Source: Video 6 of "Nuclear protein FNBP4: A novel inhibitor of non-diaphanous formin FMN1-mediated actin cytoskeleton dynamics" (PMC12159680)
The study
The authors mix purified proteins in vitro and test what FNBP4 does to actin assembly by the formin FMN1, using bulk pyrene-actin assays, bundling assays and TIRF microscopy.

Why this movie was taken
It is one condition in a set of TIRF nucleation assays that also includes actin alone, FMN1 constructs alone and FNBP4 constructs alone. There are no cells. Actin monomers purified from rabbit muscle were mixed with 50 nM FH2 FMN1 (mouse; the FH2 domain without the FH1 domain) that had been preincubated with 400 nM WW1-WW2 FNBP4 (an N-terminal fragment of the human protein). Rhodamine-phalloidin, which labels filamentous actin, is shown in white on black. The mixture was diluted into TIRF buffer and imaged on a poly-L-lysine-coated coverslip. Single field with the condition printed above it; one frame every 10 s for 10 min (61 frames), clock in min:s at top left. Scale bar 10 µm.

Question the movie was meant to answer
How do the number and length of actin filaments change over 10 min when FH2 FMN1 and WW1-WW2 FNBP4 are both present?

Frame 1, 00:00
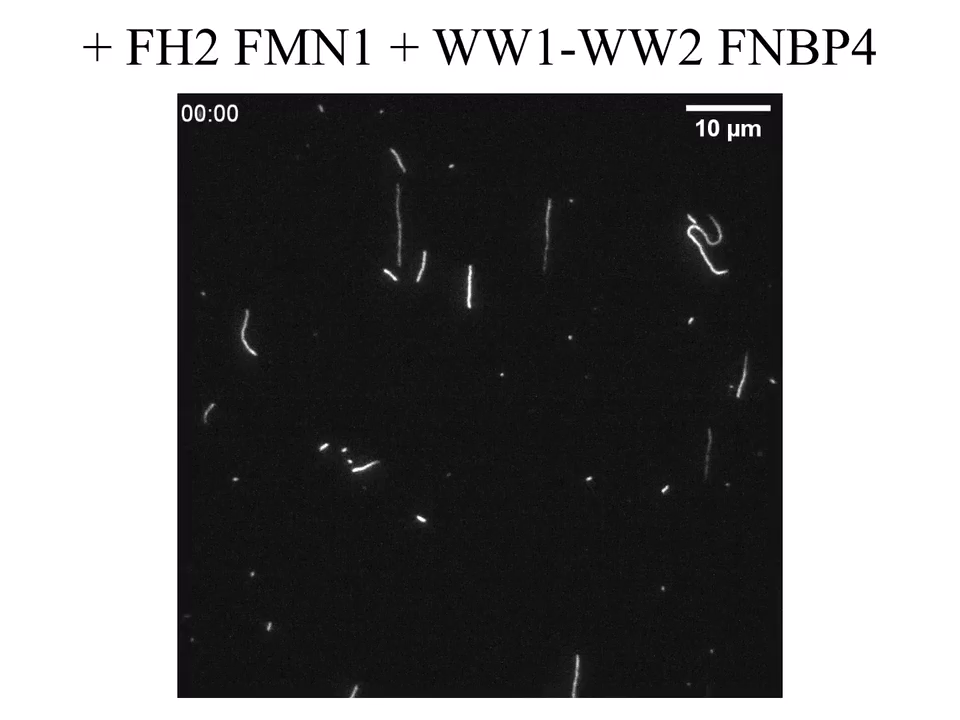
This is a reconstituted actin assembly system. Actin monomers rarely nucleate on their own because dimers and trimers fall apart quickly. In other formins, the FH2 dimer stabilises these small nuclei, then stays on the barbed end as subunits add. This FMN1 construct lacks FH1, the proline-rich segment that recruits profilin-actin and is the usual partner of WW domains. The condition therefore asks whether WW1-WW2 FNBP4 changes FH2-driven nucleation without that docking site. Blocked nucleation should leave few filaments, while active FH2 should keep adding new ones. Rhodamine-phalloidin reports only polymer and also stabilises it, so filament loss by depolymerisation should be minimal.

Assembly is already under way but sparse: roughly a dozen filaments, mostly about 2 to 10 µm long, lie among short rods and puncta, with a longer looped filament or small cluster near one edge. The longer filaments must have grown before the clock started, and their largely shared orientation suggests that flow aligned them as they landed on the poly-L-lysine. The puncta may be very short filaments, but could be aggregates. Brightness differs between filaments, perhaps through bundling, phalloidin occupancy or height in the evanescent field. One frame cannot separate weak nucleation from an early time point.

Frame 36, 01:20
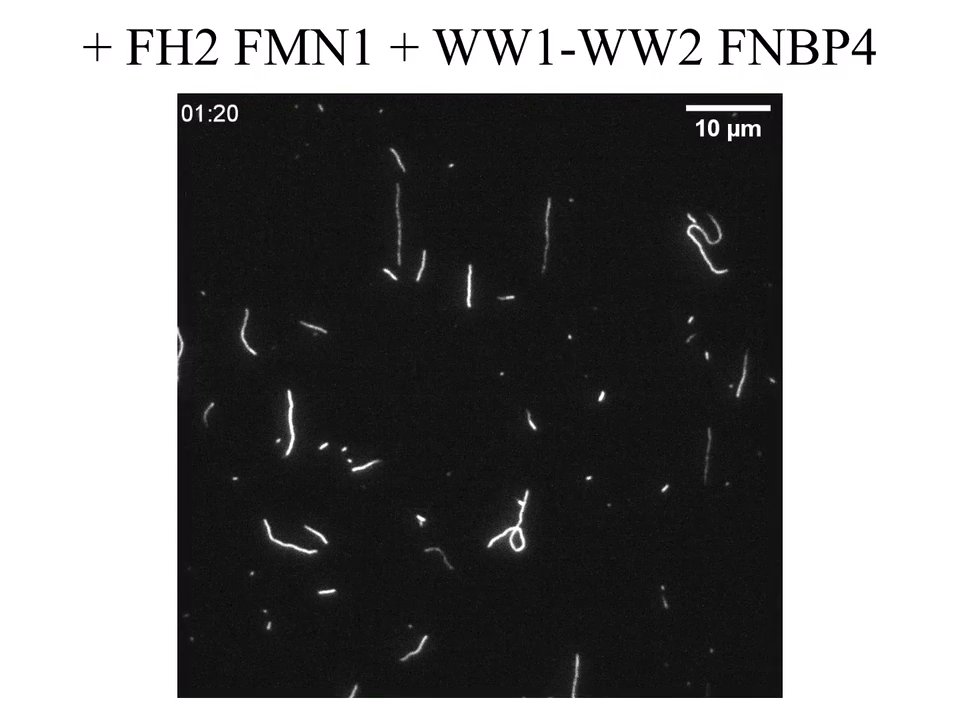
Filaments made in solution are settling onto the poly-L-lysine, and assembly at the surface is not evident. Roughly a dozen new filaments join the field, most arriving at full length between frames and then staying put. The looped filament, more than 10 µm of contour, is nearly complete by 00:10. Growing it there would take over 1 µm/s, far faster than barbed ends elongate at micromolar actin. One short newcomer instead shows about 2.4 µm at 00:30, 3.6 µm at 00:40 and then stops, so it more likely laid down a loose part than grew. Filaments already bound keep their lengths for 80 s, so their ends are not visibly adding subunits. Dilution may have left too little free monomer, FH2 may be slowing the barbed ends, or surface attachment may hinder growth.

The newcomers lie in varied directions, some bent or looped, as expected if flow had stopped after aligning the first arrivals. My first note treated accumulation here as ongoing nucleation; the rising count more probably samples polymer nucleated earlier in solution. Polymer clearly formed, but judging FNBP4's effect needs the FH2-alone and actin-alone fields.

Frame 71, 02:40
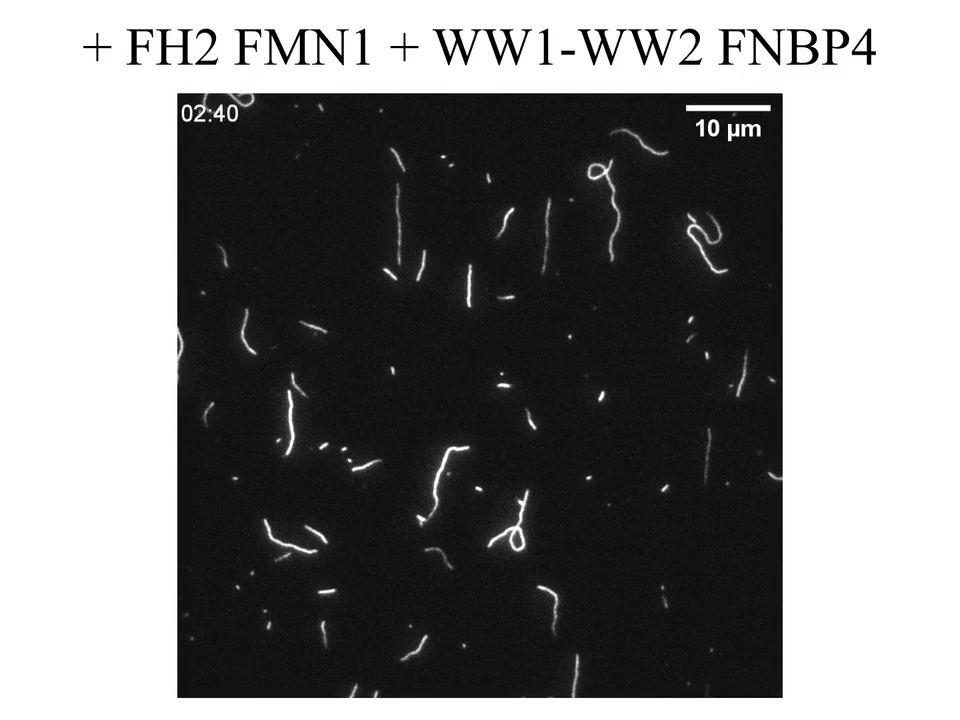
Solution-made polymer keeps landing at about the same pace, with roughly a dozen more filaments plus several short rods and puncta in 80 s, so the reservoir above the coverslip is not obviously exhausted. The clearest case is a looped filament with over 15 µm of contour: a faint spot marks its foot at 02:00, and the whole contour is down by 02:10. Its loop has a radius of about 1 µm, much tighter than thermal bending should often give, since phalloidin-bound actin has a persistence length near 17 µm (PMC11786770). Shear, or surface capture while the filament was still moving, probably holds such loops closed.

Other newcomers land in stages. One shows about 5 µm at 01:40, next to a spot already bound at 01:20, and about 11 µm at 01:50, then stops. Growth would need roughly 0.6 µm/s followed by a sudden halt, so a tethered filament almost certainly laid down its free part. A curved filament likewise goes from about 5 to 8 µm between 02:20 and 02:30.

Earlier filaments still neither lengthen nor visibly shorten, the latter consistent with phalloidin stabilisation. Count here therefore tracks deposition, a poor measure of nucleation rate.

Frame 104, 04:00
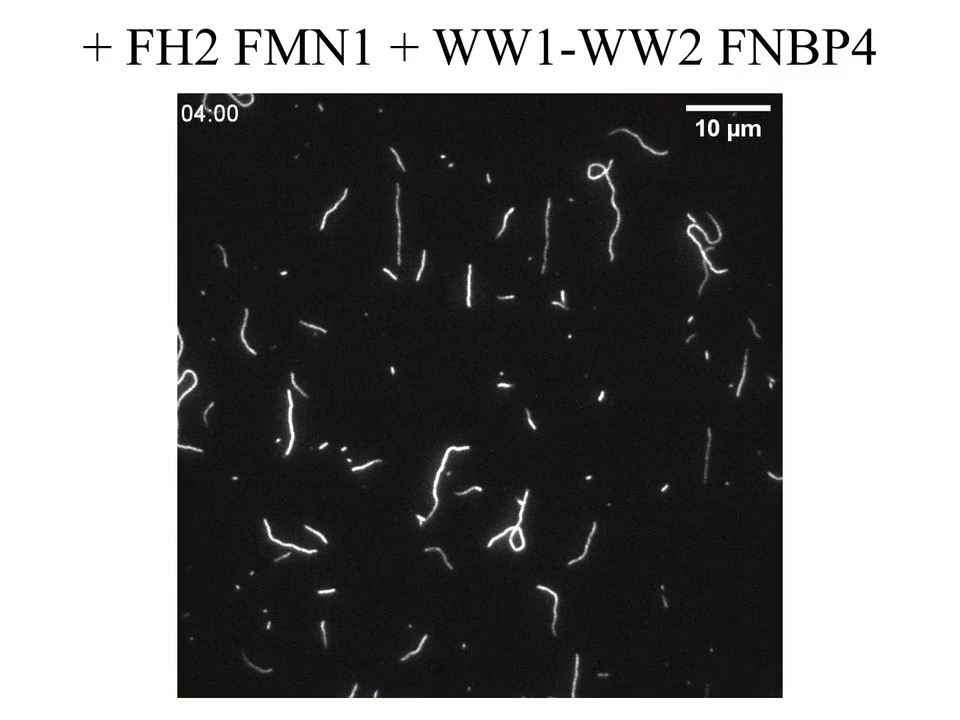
Deposition of ready-made polymer still dominates, at a similar or slightly lower pace: about ten filaments and short rods join in 80 s. A hairpin-looped filament at the field edge is absent at 03:30 and in place by 03:40, too fast for subunit addition. Filaments bound earlier keep their lengths, so elongation at the surface remains undetectable.

One newcomer strengthens the tether explanation. A spot already bound at 02:40 gains a tail of roughly 3 µm between 03:00 and 03:10, then stays that length through 04:00. A growing barbed end would be unlikely to run at about 0.3 µm/s and stop at once, so a filament held at one end probably laid its free part onto the poly-L-lysine.

By 04:00 another filament meets the older looped cluster, giving a branched outline. With no branching factor listed in the mix, chance overlap is likelier than branching; FH2-mediated side binding is possible but untested here.

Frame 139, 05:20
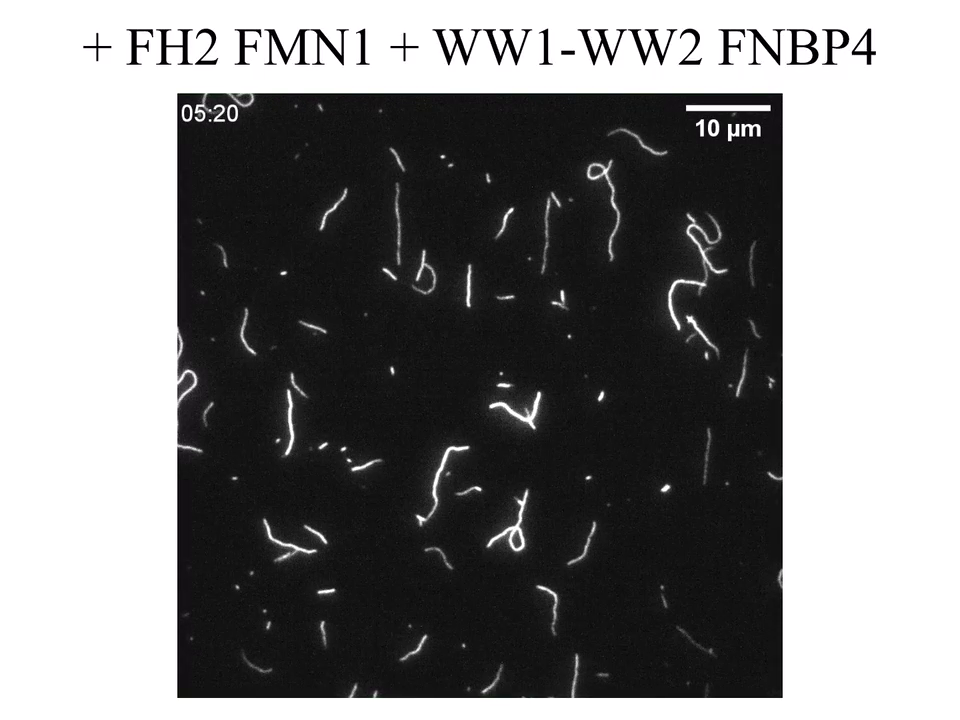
Landing of ready-made polymer continues at a similar pace, with about ten new filaments in 80 s, but many now land on polymer that is already bound. A bright filament about 6 µm long settles beside and across bound puncta by 04:30. An arc of roughly 10 µm joins the looped cluster between 04:50 and 05:00, again too fast for subunit addition. By 05:10 a curved filament closes a D against a short one, and by 05:20 a bright V covers another.

This weakens my preference for chance overlap only a little. Bound filaments cover about 5% of the surface, but newcomers several micrometres long sweep across much more of it: the same shapes placed at random on this field would meet older polymer in about four of ten cases, against about seven seen. FH2 dimers of some formins bind filament sides and bundle actin, so FMN1 could be capturing newcomers here. Alternatively, the cluster may have laid down a dangling part of itself, and with so few events chance remains possible. The brightness of the arc and V would fit bundles, but other single-looking filaments are nearly as bright, so differences in dye occupancy fit too.

Isolated filaments keep their lengths, so surface elongation is still not evident.

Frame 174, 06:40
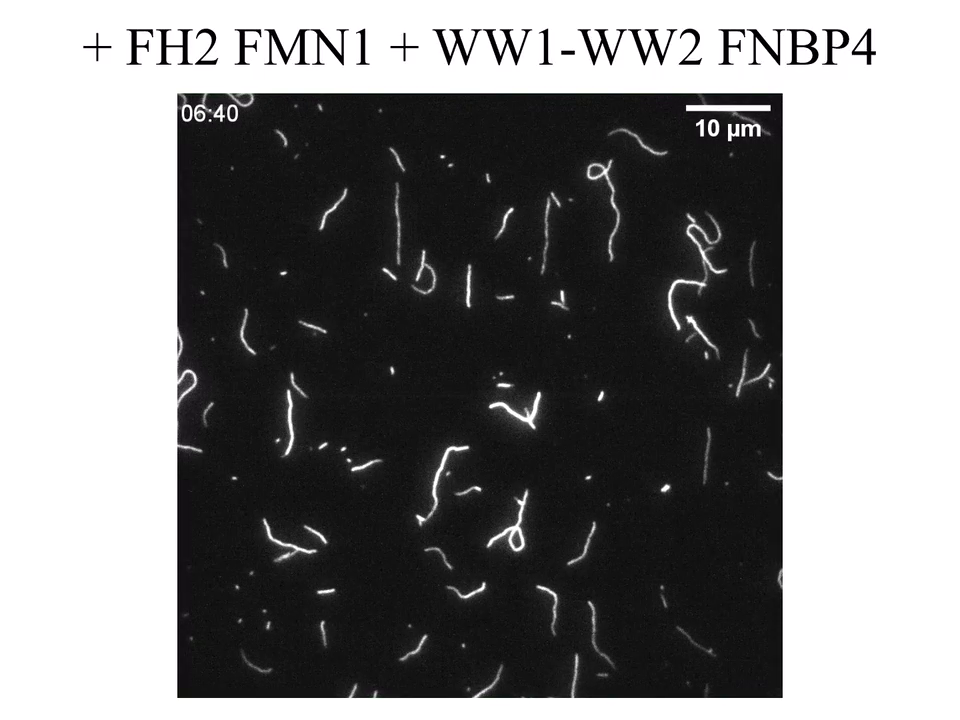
Polymer delivery to the surface is slowing: about six or seven filaments and short pieces join in 80 s, against roughly a dozen early on. Much of the coverslip is still bare, so the nearby pool of landable filaments is probably thinning. Strong ongoing nucleation in solution should have refilled that pool, but the counts are too small to rule it out.

Two newcomers again land in stages. One presents about 2 µm at 06:10, reaches 5 µm by 06:20, then stops. Another shows about 5 µm at 06:20 and 9 µm by 06:30, then also stops. Steps of 3 to 4 µm in 10 s followed by no change, while older filaments keep their lengths, fit filaments laid down from an anchored segment better than subunit addition.

By 05:50 a filament of about 4 µm bridges a straight filament and neighbouring puncta, but the looped cluster and the V gain nothing visible. Contact with older polymer is therefore not a rule for new arrivals: side capture by FH2 remains possible for the bridge, as does chance contact.

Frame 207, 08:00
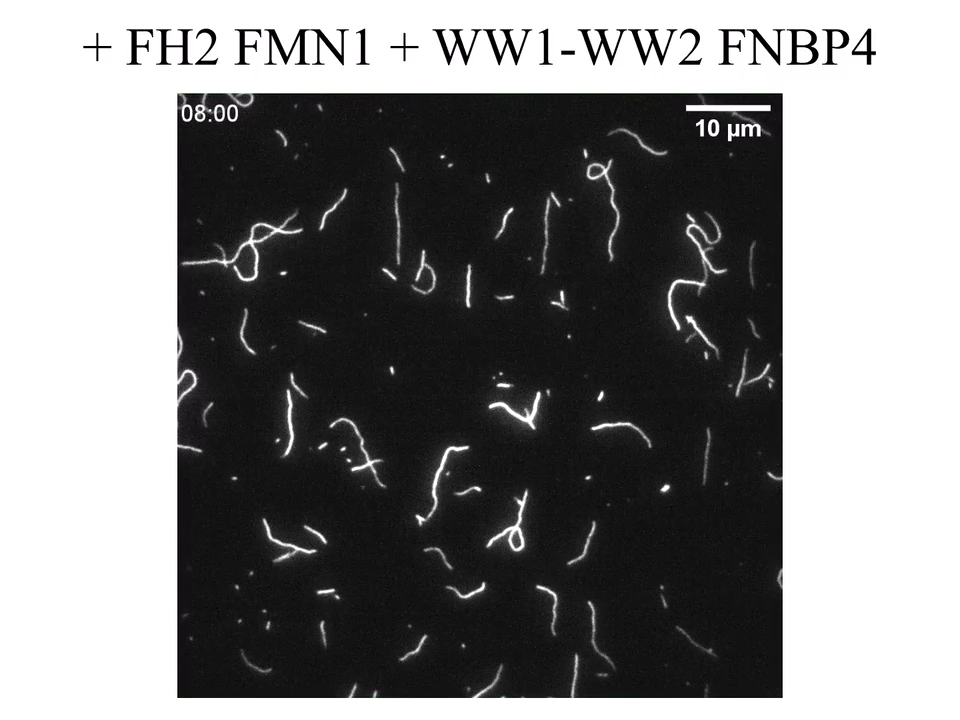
Solution-made polymer is still being delivered, now in fewer but longer pieces: four substantial filaments and about three short rods in 80 s. An S-shaped filament of roughly 14 µm, absent at 07:10, is in place by 07:20, and one of about 16 µm crosses it between 07:50 and 08:00. Growth at the surface would require well over 1 µm/s, while older filaments keep their lengths. A third shows about 7 µm at 07:40 and 12 µm, with a hooked end, by 07:50, then stops, again probably staged landing.

The falling count in my last note therefore need not mean less polymer arriving. Late, long arrivals could reflect elongation or end-to-end annealing in solution, or slower diffusion of long filaments; these counts cannot separate them.

The third filament crosses an older one, and the two longest cross each other without obviously aligning along their lengths. Long filaments intersect more often by chance, so this gives little support for FH2 bundling, although point contacts through FH2 remain possible.

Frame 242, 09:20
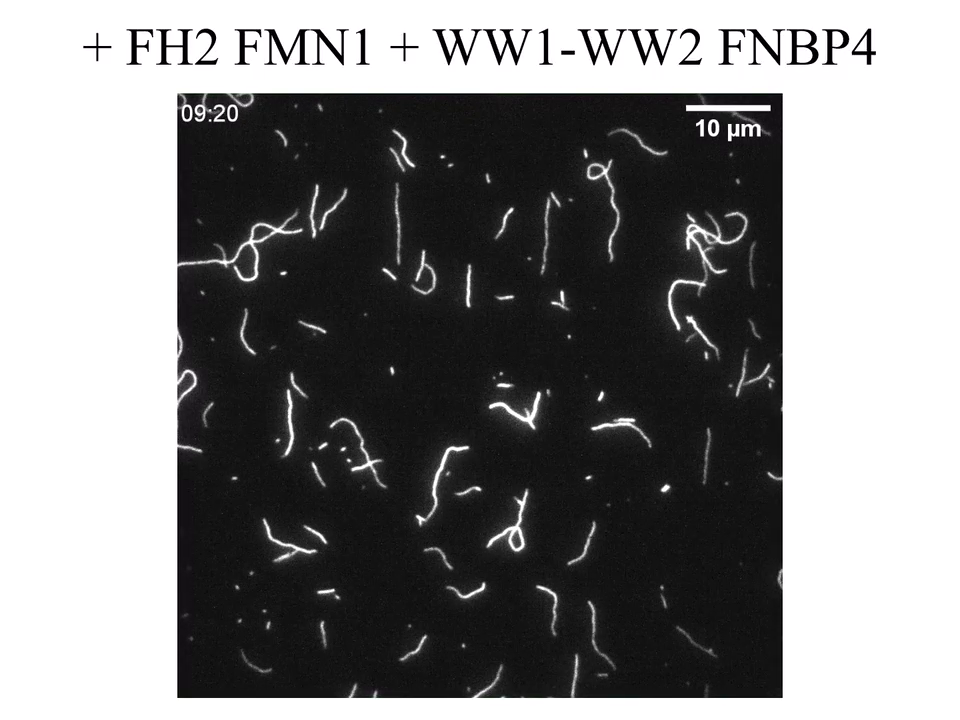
Solution-made polymer is still landing slowly, with about five pieces in 80 s, but the newcomers are mixed in length: roughly 3 to 6 µm for three of them, one shorter rod, and one long loop. The late shift toward longer filaments in my last note is therefore not sustained and was probably small-number variation.

Much of the new polymer settles beside older polymer. A filament of about 6 µm lies next to another by 08:10, and a kinked one flanks a short filament by 08:40. At 09:00 a rod of about 2.5 µm binds almost parallel to a curved filament, nearly touching its side, where a spot had landed at 08:50. This is a better candidate for FH2-mediated lateral capture than the recent crossings, but one example could still be chance, because polymer is now spread widely enough that random placement would give about half of such newcomers a contact. Between 09:10 and 09:20 the looped cluster, where a spot had just landed, gains roughly 13 µm of curved contour, over 1 µm/s if grown in place, so it captured a filament or laid down a dangling one.

Isolated older filaments still neither lengthen nor shorten appreciably.

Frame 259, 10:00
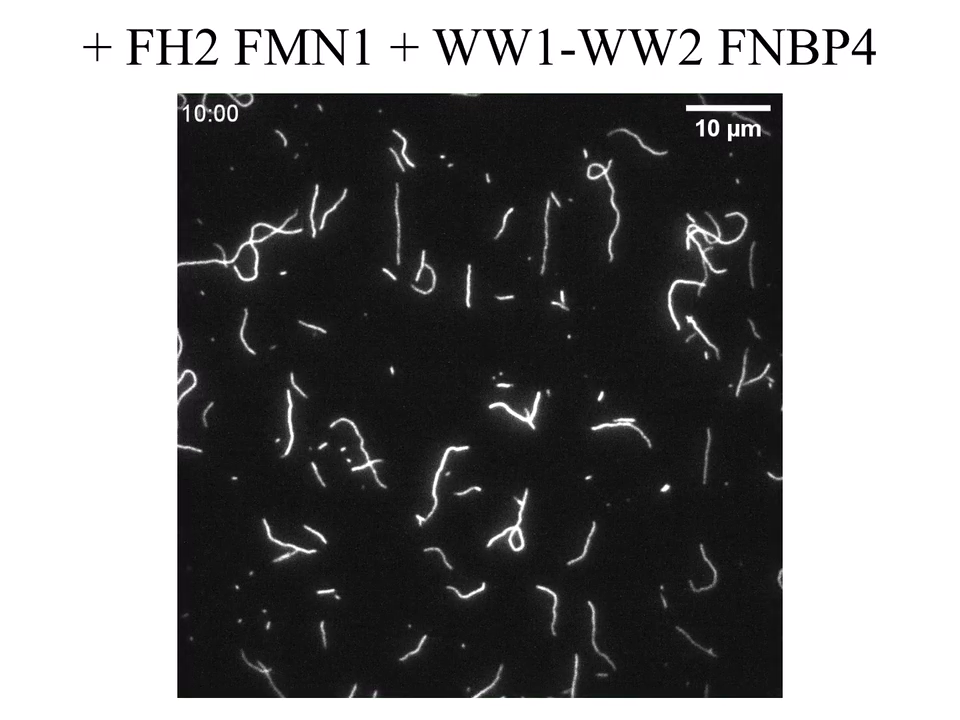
Ready-made polymer is still reaching the surface slowly at the end of the assay, with two clear filaments in 40 s and a piece or two at the field margin. One filament is absent at 09:40, shows about 4 µm at 09:50 and a hooked contour of roughly 9 µm at 10:00. Steady growth would need over 0.4 µm/s while its neighbours keep their lengths, so an anchored filament more probably laid down its free end. The other newcomer, about 5 µm and in place by 09:40, crosses an older curved filament at an angle, so it adds no support for lateral bundling by FH2.

Over 10 min the field has gone from about 15 to about 60 separable filaments and tangles, and from about 100 to nearly 500 µm of bound polymer, almost entirely by deposition, while individual bound filaments held their lengths. The matched fields at 10 min, measured the same way, carry about 160 µm for actin alone, 135 µm for FNBP4 alone and 720 µm for FH2 alone. FNBP4 therefore leaves much of the FH2-driven polymer in place here, plausibly because its WW domains need the missing FH1. The shortfall against FH2 alone could be weak inhibition or field-to-field variation.

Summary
Actin nucleates poorly alone because small oligomers fall apart. In other formins, FH2 dimers stabilise these nuclei. Here FH2 FMN1, preincubated with WW1-WW2 FNBP4, acted without FH1, a likely WW-binding site. Rhodamine-phalloidin reported and stabilised the polymer.

At 00:00 about 15 filaments, mostly 2 to 10 µm long, were already bound, so assembly preceded the clock. Ready-made polymer then settled onto the poly-L-lysine, at roughly a dozen filaments per 80 s until 02:40 and about half that by 06:40. Many arrived nearly whole between frames, including a loop of over 15 µm at 02:10. Others probably landed in stages from an anchored segment (01:40 to 01:50, 06:10 to 06:30, 09:50 to 10:00). Long filaments joined between 07:00 and 08:00, but later arrivals were mixed. From 04:00 newcomers often contacted bound polymer. Isolated filaments neither lengthened nor shortened appreciably through 10:00. Deposition therefore built the final field of about 60 filaments and tangles, while elongation of bound ends went undetected.

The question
Visible filament number rises about fourfold, from about 15 at 00:00 to about 60 at 10:00, and bound polymer about fivefold, from about 100 to nearly 500 µm, fastest before 02:40. Individual bound filaments keep their lengths. The population gains members longer than 10 µm, yet short rods and 3 to 6 µm filaments persist; overlaps blur the length distribution.

The movie answers the descriptive question clearly for the surface (00:00, 02:40, 05:20, 08:00, 10:00), but only partly for nucleation, because landing, not birth, sets the count. The matched fields give the comparison. At 10:00 they carry about 160 µm for actin alone, 135 µm for FNBP4 alone and 720 µm for FH2 alone. FH2 with FNBP4 therefore stays about three times above actin alone, at about two thirds of FH2 alone. With FH1 present, the same FNBP4 fragment lowers the field from about 660 to 170 µm, close to actin alone. FNBP4 thus largely spares FH2 activity while strongly reducing FH1-FH2 activity, consistent with a need for FH1. With one field each, a weak effect on FH2 cannot be separated from variation.

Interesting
1. Bound filaments do not elongate: isolated ones typically change by under 0.5 µm over several minutes. Filaments in the actin-alone and FH2-alone fields do not lengthen either, so slowing of barbed ends by FH2 is not needed to explain it; scarce monomer after dilution or surface hindrance is likelier. I am confident of the observation, moderately of the cause. Adding labelled monomer of a second colour would show whether ends remain active.

2. Newcomers often settle on or beside older polymer (05:20, 09:00, looped cluster by 09:20), but about as often as the same shapes placed at random would: 20 of 48 touch, against about 18 expected. There was a modest excess between 04:00 and 05:20. FH2 side capture is therefore possible but not required; my confidence in it is low. Labelled FH2 and preformed filaments lacking FH2 would test it.

3. Some loops are only about 1 µm in radius (02:40). Phalloidin-bound actin has a persistence length near 17 µm (PMC11786770), so thermal bending alone should rarely produce them. Shear, surface trapping or FH2 crosslinks at crossings may hold them. However, the actin-FNBP4 field without FMN1 also ends with a closed loop, so FH2 is not essential for looping; confidence is moderate that something beyond thermal bending contributes. Gentler mixing, passivated coverslips and labelled FH2 could separate these.

